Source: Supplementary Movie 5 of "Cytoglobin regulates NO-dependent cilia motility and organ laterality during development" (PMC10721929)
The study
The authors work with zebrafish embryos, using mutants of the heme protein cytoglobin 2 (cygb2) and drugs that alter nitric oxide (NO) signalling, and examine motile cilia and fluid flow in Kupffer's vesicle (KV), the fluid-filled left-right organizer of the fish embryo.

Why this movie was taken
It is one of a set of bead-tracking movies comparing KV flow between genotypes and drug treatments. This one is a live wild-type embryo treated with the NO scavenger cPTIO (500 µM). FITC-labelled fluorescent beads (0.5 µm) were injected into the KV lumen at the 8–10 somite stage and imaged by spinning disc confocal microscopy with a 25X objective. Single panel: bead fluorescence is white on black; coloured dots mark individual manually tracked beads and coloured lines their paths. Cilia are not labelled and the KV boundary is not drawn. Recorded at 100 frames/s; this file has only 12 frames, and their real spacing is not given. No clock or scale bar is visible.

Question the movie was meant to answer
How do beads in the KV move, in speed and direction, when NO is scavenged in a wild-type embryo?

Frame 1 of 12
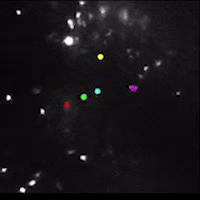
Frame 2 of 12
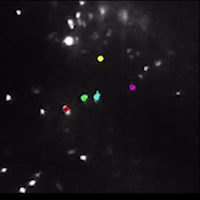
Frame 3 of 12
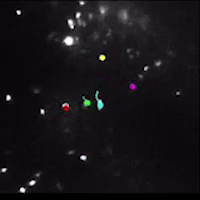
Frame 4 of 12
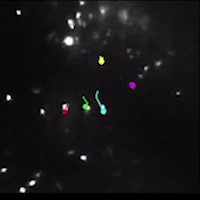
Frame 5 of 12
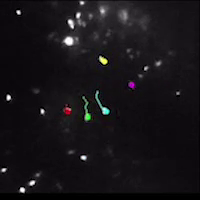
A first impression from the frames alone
Two beads share one rotation centre: the middle bead's quarter arc is centred close to the far-side bead's hook. Seen in frames: by eye, the middle bead's whole path fits a quarter of a circle of nearly constant radius, and its centre falls within about one bead width of the centre of the far-side bead's small hook. Both turn counter-clockwise in this view. The notes treated the hook as a possible vortex core from its own turning; the shared centre is separate geometric support. Inference: after NO scavenging, the vesicle may keep a real vortex displaced toward one flank, so residual flow is better described as an off-centre rotation than as generally patchy motion. A displaced core could arise if one sector of the ciliated lining drives more strongly than the opposite one. Two beads do not fix a flow field, and neither closes a circuit.

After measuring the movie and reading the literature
Two drifting beads hint at an off-centre swirl
In one fish embryo treated with a nitric oxide scavenger, two of five tracked beads curve around roughly the same off-centre point, but a simple one-way drift plus one locally turning bead would look just as swirl-like, so a displaced whirlpool is not shown.

Fluid in the zebrafish left-right organizer normally circulates as a vortex. Do two beads show that one survives, pushed toward a flank, when nitric oxide is scavenged?

The geometry is as described, for 2 of 5 beads in one embryo. The middle bead follows an 82-degree arc of 40 px radius with ~1 px residual; the far-side bead makes a 263-degree, 5 px hook; the centres are 7.5 px (about 4 um) apart and both turn the same way. Visible bead light gives ~6 px.

The coincidence cannot carry the conclusion. With accumulated random motion the arc's centre is uncertain by 12-29 px at 95%. The published outline of this embryo, registered to about 1 px, puts that centre 4 um from the wall with over half of the circle outside the lumen, so no bead could complete it. The yellow bead, equally far from the proposed centre, moves straight inward instead of round.

I then searched the lumen for any swirl centre, without assuming rigid rotation. The best is (132, 90), close to the hook, better than randomly oriented tracks (p about 0.03) and fairly stable when single beads are dropped. The same search strongly detects rotation in wild type and the NO-donor rescue, and not significantly in the mutant (p 0.085). That favours the finding. But straight, one-way streaming of the other four beads plus the real hook reproduces the score in 71% of simulations, with the same centre. One common direction describes the tracks as well as rotation does (0.621 vs 0.626). The data therefore cannot separate a displaced vortex from drift plus local turning. An earlier argument of mine, that the middle bead's net motion excludes rotation about the lumen centroid, did not survive stepwise checking. Rotation about the centroid is still disfavoured, since two beads turn the other way about it.

Seen: the two curved tracks and a mostly shared drift. Untested: depth, embryo axes, uneven ciliary drive, any effect of NO, any comparison of centre offset with controls.

The source paper plots these tracks in Fig. 4a and reports slower beads under cPTIO; I found no mention of a vortex centre. Cilia length in treated wild type looks little changed (Supp. Fig. 6b). Off-centre rotation is itself known: the normal vortex centre is described as displaced toward the anterior corner (PMC4980428). What would be new is a shift caused by NO loss, and that is not shown here.

The movie is mirrored relative to the printed panel, so handedness should not be read from it.

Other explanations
(a) A real displaced, flattened vortex with its core near the hook, about 30%. For: the swirl statistic above; the middle bead's constant-radius arc; magenta's larger angular travel (263 vs 97 deg about the hook centre). Against: yellow, 38 px away (like cyan's 40 px), moves 20 px inward with ~0 net tangential motion; only 45% of the cyan circle lies in the published outline and its centre is 8 px (4 um) from the wall, so a closed circle is impossible; no bead closes a circuit.
(b) Rotation about the lumen centroid, about 10%. Against: magenta and yellow turn clockwise about it, and cyan passes 2.8 px from it while moving. For: cyan, green and red turn counter-clockwise step by step about it. My earlier net-motion figure, with cyan clockwise about the centroid, is unreliable because the track passes so close; it is withdrawn as proof.
(c) Tracking or display artefact, about 5%. For: dots off the beads; green dot strays at frames 10-12. Against: bead light follows the same hook and arc; stuck beads mostly move <1 px.

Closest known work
PMC4980428 (opened, passages): nearest. States the normal KV vortex centre is displaced toward the anterior corner (citing Supatto 2008) and models this from anterior cilia clustering. Same: off-centre rotation from uneven ciliation. Differs: untreated KV, model; here unknown orientation, five beads, cPTIO. Left as new: only whether NO scavenging moves the centre, which is untested here.
PMC5383854 (opened, passages): wt flow stronger anteriorly and on the left, kept with longer cilia; no NO.
PMC8047213 (opened, passages): Pkd2 reduction gives slower flow, homogeneous or still heterogeneous depending on KV architecture; no NO.
PMC5608511 (not opened; listing only): motile/immotile cilia ratio.

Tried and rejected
Shared centre as independent proof of a vortex: cyan's centre error is as large as the separation. Cyan's net motion as proof against rotation about the centroid: withdrawn. All-five counter-clockwise region as proof: random tracks do it in 26%. The p = 0.027 swirl result as proof: streaming plus the hook reproduces it. Hook as pure Brownian wandering: disfavoured. Stage drift: rejected. Stuck beads as still points inside the vortex: dropped, as they lie at or outside the outline. Speeds: frame spacing is not stated; assuming 10 s, cyan gives 3.2 um/s, below what Fig. 4b appears to plot for cPTIO, so it was not used.

